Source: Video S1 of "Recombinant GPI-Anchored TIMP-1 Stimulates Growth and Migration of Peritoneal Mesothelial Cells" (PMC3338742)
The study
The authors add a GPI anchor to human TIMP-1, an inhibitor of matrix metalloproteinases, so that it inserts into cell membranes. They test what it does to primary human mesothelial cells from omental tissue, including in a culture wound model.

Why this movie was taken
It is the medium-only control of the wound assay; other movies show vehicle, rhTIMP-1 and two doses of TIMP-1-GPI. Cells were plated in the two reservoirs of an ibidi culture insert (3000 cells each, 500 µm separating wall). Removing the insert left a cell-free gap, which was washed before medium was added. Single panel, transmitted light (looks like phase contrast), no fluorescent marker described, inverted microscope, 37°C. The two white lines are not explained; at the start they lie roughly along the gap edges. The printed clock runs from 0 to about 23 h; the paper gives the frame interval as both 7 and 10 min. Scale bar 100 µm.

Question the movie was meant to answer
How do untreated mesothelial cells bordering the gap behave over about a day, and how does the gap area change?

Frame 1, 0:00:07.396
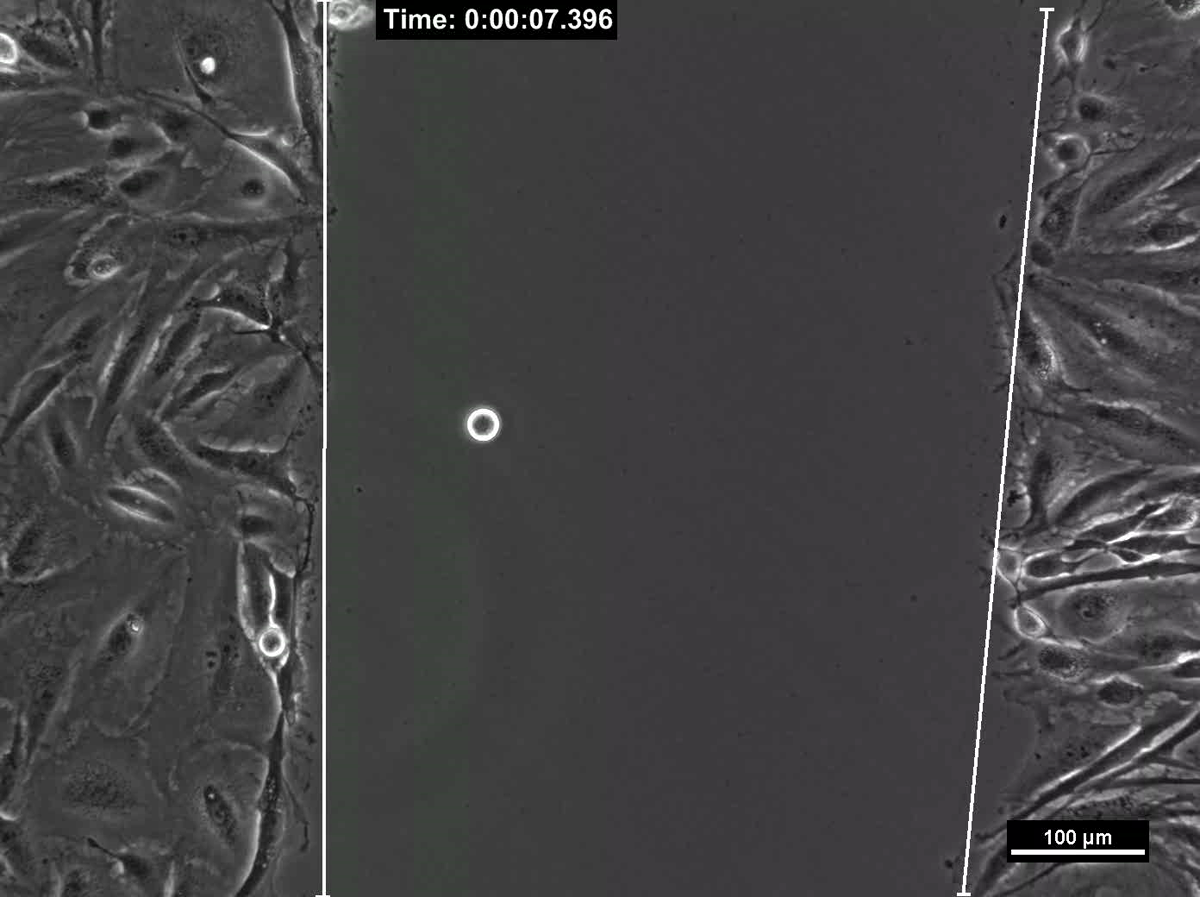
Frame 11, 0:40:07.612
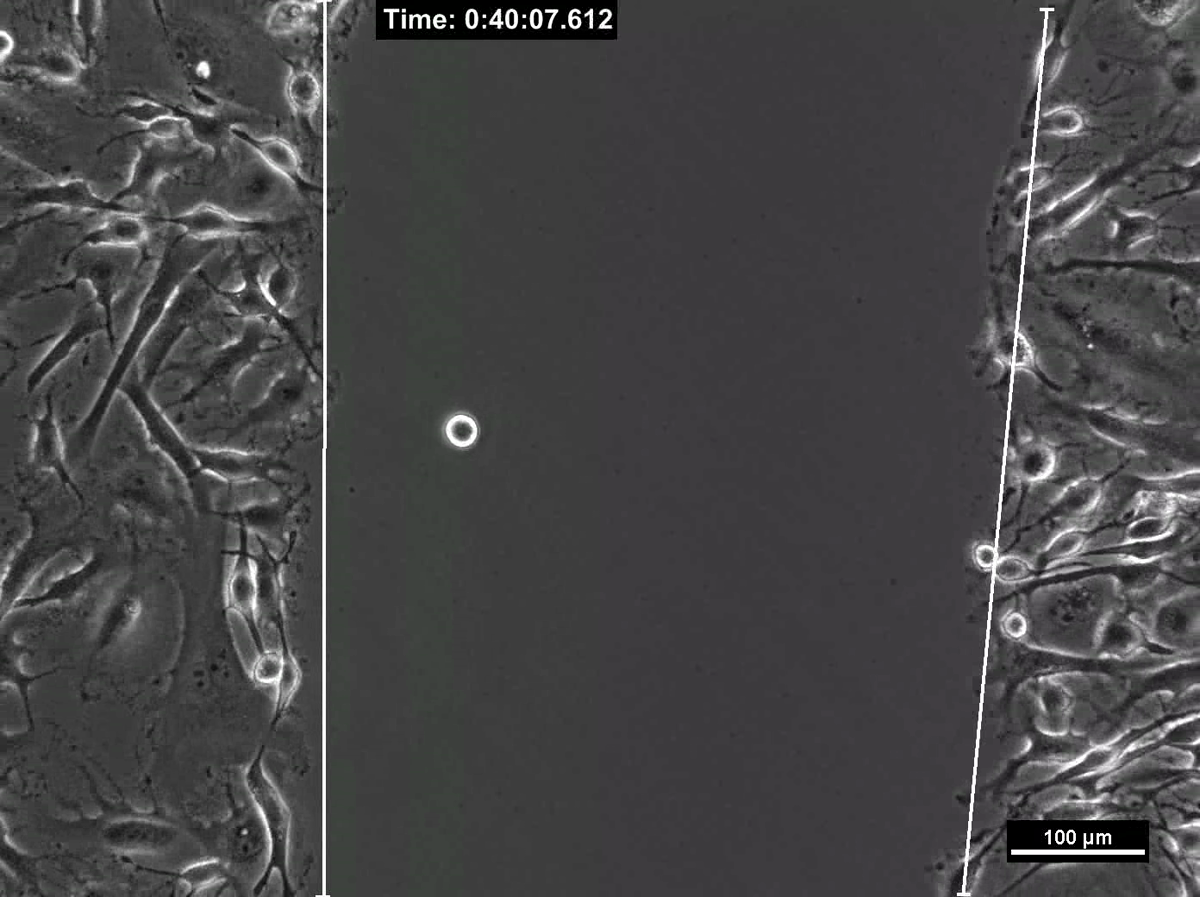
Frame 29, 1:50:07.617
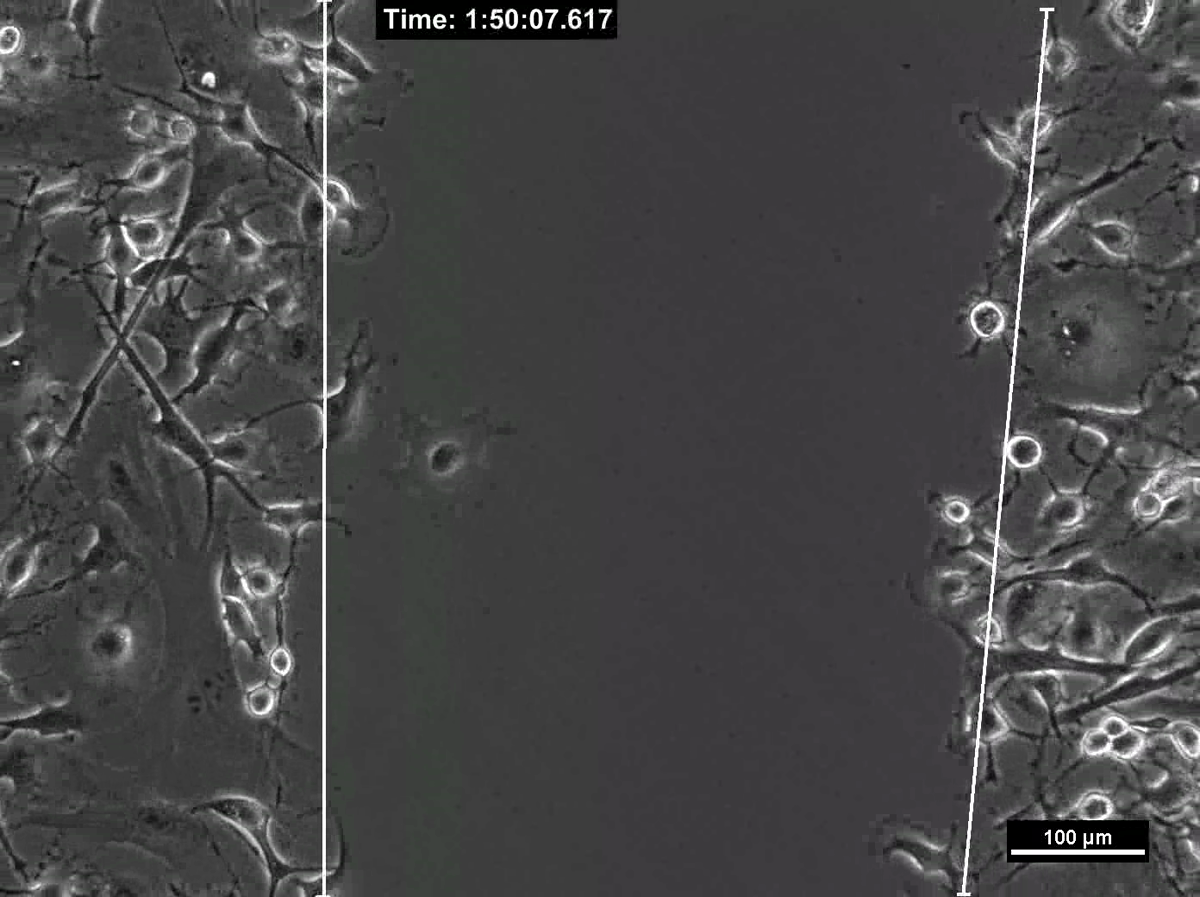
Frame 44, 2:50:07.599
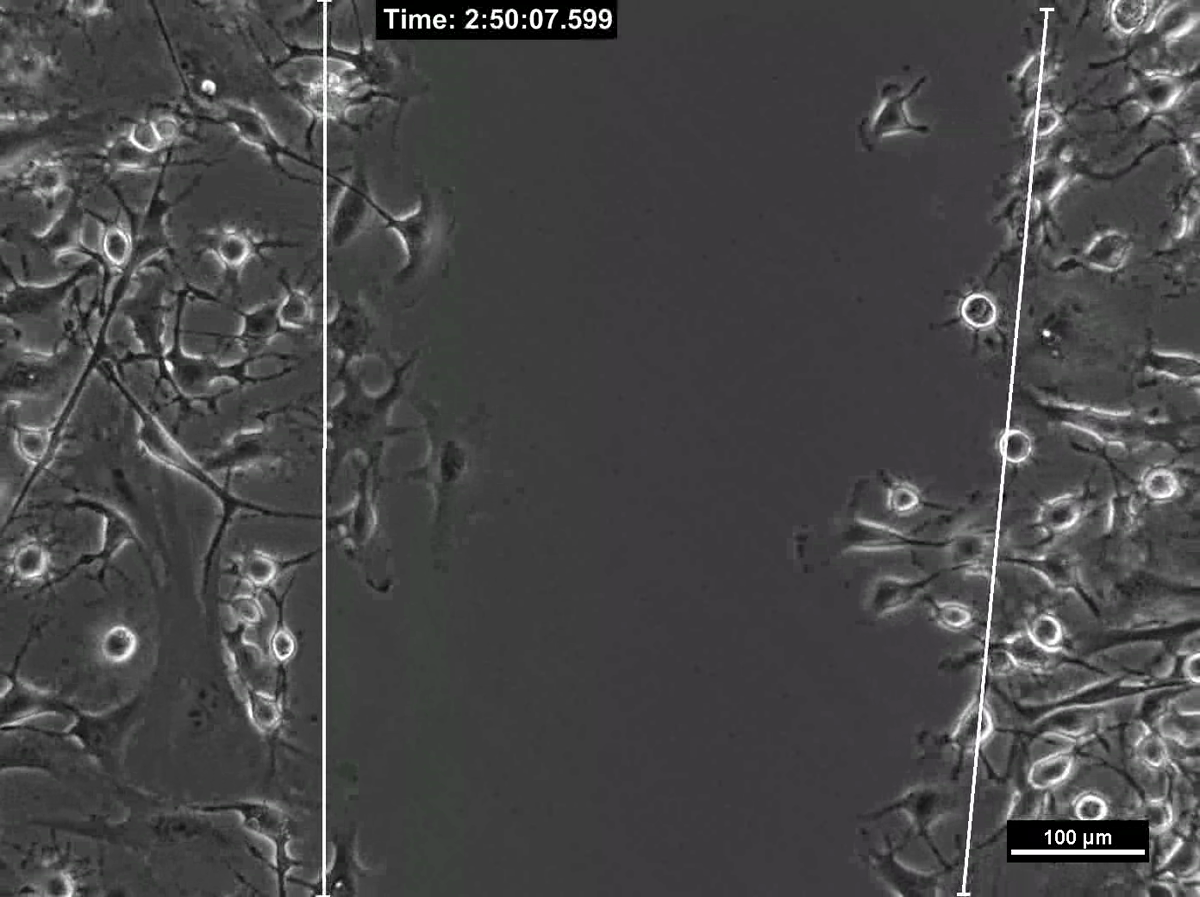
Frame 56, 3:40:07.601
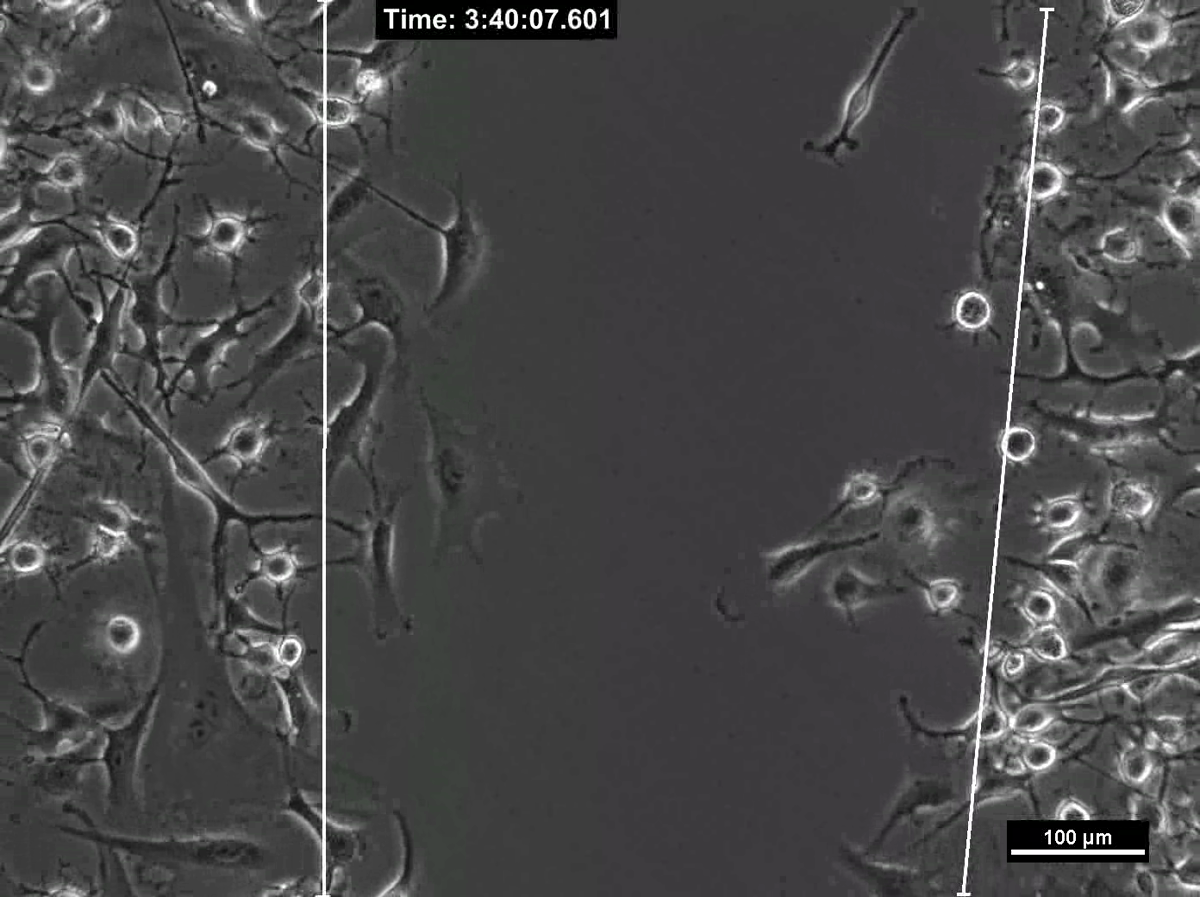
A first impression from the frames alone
Sheet-wide synchronous retraction before any migration. Frames: spread cells in both sheets pull in within about 20-40 min, leaving branched processes, far from the edge as well as at it. Knowledge: a freed edge normally activates border cells first, so a whole-field response points to a shared trigger. Inference: wash, medium composition, temperature or pH, or cleavage of adhesion proteins. According to the notes, the vehicle and rhTIMP-1 fields also retract while the TIMP-1-GPI fields stay spread, so the apparent closure effect may begin as protection from this retraction.

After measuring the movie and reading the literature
Control cell sheets round up; treated ones stay flat
Within 20-40 minutes of the start of filming, human mesothelial cells round up at all measured depths in 3 of 3 control fields and in 0 of 2 fields given TIMP-1-GPI, but with one field per condition, no unwounded well and control labels that disagree with the paper's figure, the cause is untested.

The missing tests come first. No unwounded well, no image before insert removal, no replicate and no matched inactive protein is available, so neither cause nor protection can be tested here. Lost cell area was not confirmed either: the flat-substrate index did not rise in S1 in the first 40 minutes and rose in a field that did not retract.

What is seen is early rounding. In 3 of 3 control fields the bright-halo fraction of the sheet rises 1.43- to 1.50-fold by 40 minutes; in 0 of 2 TIMP-1-GPI fields does it rise (0.80, 0.90). By eye, spread cells on both sides pull in and leave branched processes, while TIMP-1-GPI fields stay flat. Only about eight separate images lie in the stated frames.

'Synchronous' needs narrowing. S1 has an edge-first order with a lag of about 10 minutes; S2 is reversed and S3 mixed. The visible S1 left sheet ends about 240 µm from the edge. S1 begins within the TIMP-1-GPI range, but S2 and S3 begin rounder, so two of three controls already differ at frame 1.

Timestamp jitter places S2 to S5 in one run (r 0.83-0.96); S1 is unproved. Chamber temperature and gas alone therefore do not explain the contrast within those four. Density, handling, solution, carrier or protein remain. I favour a response to wash and solution change as trigger, with a well-specific factor sparing the treated wells; this is inference. Direct protection by anchored TIMP-1 is weakly supported: no dose order, onset within 10 minutes, one field each, incorporation tested at an hour.

The paper reports closure and not early retraction. Figure 5 shows control wounds narrowing and reopening. It also undermines the control labels: its 'rhTIMP-1, 20 h' panel matches the 'medium control' movie at 21:10:07 and its 'rhTIMP-1, 0 h' panel matches the first frame of the 'vehicle' movie. The three fields behave alike, so the 3-versus-2 contrast does not depend on which control is which, but saying that soluble TIMP-1 fails to protect does.

The nearest other paper opened uses the same insert with endothelial cells and mentions no such retraction in the passages read. The useful message is a caution: these fields differ in cell shape at or within minutes of the first frame, so wound-area curves may mix retraction and respreading with migration.

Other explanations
Contrast and trigger are separate questions, so these are not exclusive.

1. Well-to-well density or handling as cause of the contrast (about 45%). For: S2/S3 rounder and visibly more crowded at frame 1; n = 1 field each. Against: S1 starts as flat as the TIMP-1-GPI fields. Density not counted.

2. Something in the TIMP-1-GPI preparation other than inhibitor activity, such as carrier, residual Triton X-100, lipid or CHO protein (about 25%). For: detergent-extracted CHO product. Against: a vehicle control exists, but its composition is not given and its label is uncertain.

3. Acute protection by anchored TIMP-1 (about 7%). For: 2 of 2 TIMP-1-GPI fields spared, rhTIMP-1-labelled field not. Against: no dose order (7 ng/ml 0.80, 14 ng/ml 0.90), present from the first 10 min, incorporation tested only at 60 min, label conflict.

4. Edge-triggered contraction as trigger (about 20%). For: S1 edge-first order; a fast signal could cross within one interval. Against: S2 reversed, S3 mixed; TIMP-1-GPI fields have free edges and do not contract.

5. Common temperature, pH or gas shift as trigger (about 20%). Not testable here; alone it does not explain the contrast within S2-S5.

6. Focus drift (under 5%): cell shape changes, and S3 retracts with almost no shift. Cell death as the main cause (under 5%): many cells move and look spread later, not counted.

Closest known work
PMC8064576 is the nearest other paper I opened, at passages only. Same ibidi insert and rinse, with endothelial cells; 28,000-35,000 cells per reservoir against 3,000 here. It reports marginal and submarginal cells of similar size after insert removal, whereas a scratch enlarges marginal cells. No early sheet-wide retraction appears in those passages. What is left as new: early rounding of untreated or control mesothelial fields in this assay, and its absence in the two TIMP-1-GPI fields, as a description.

PMC3338742 (opened, the source): same movies, closure only.

PMC11378911 (abstract opening only): Rho active during retractions of endothelial and other cells; candidate machinery.

PMC9520027 (abstract opening only): lysophosphatidic acid as an active serum component in epithelial culture; bears on the serum idea only.

PMC6359047 (abstract opening only): designer TIMP-1 with a GPI anchor in renal carcinoma; not acute spreading.

That solution change or serum lipids can round cultured cells within minutes is established knowledge; my searches retrieved no paper showing it in mesothelial barrier assays.

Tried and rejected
Covered area by local texture was saturated. Flat-substrate area did not show the early change and rose in S4. Distance bins gave edge-first order in 1 of 3 controls; in S4/S5 they are meaningless because there is no rise to normalise. Regression of closure on early spread was not done: five fields in two clusters. Chamber temperature or gas alone was rejected as the source of the S2/S3 versus S4/S5 contrast. Distinct-image counts in S4/S5 (156, 161) are inflated by the repeat detector late in those files; the first 18 clocks were read by eye. Figure-movie identity was judged by eye because the figure was not available to scripts.

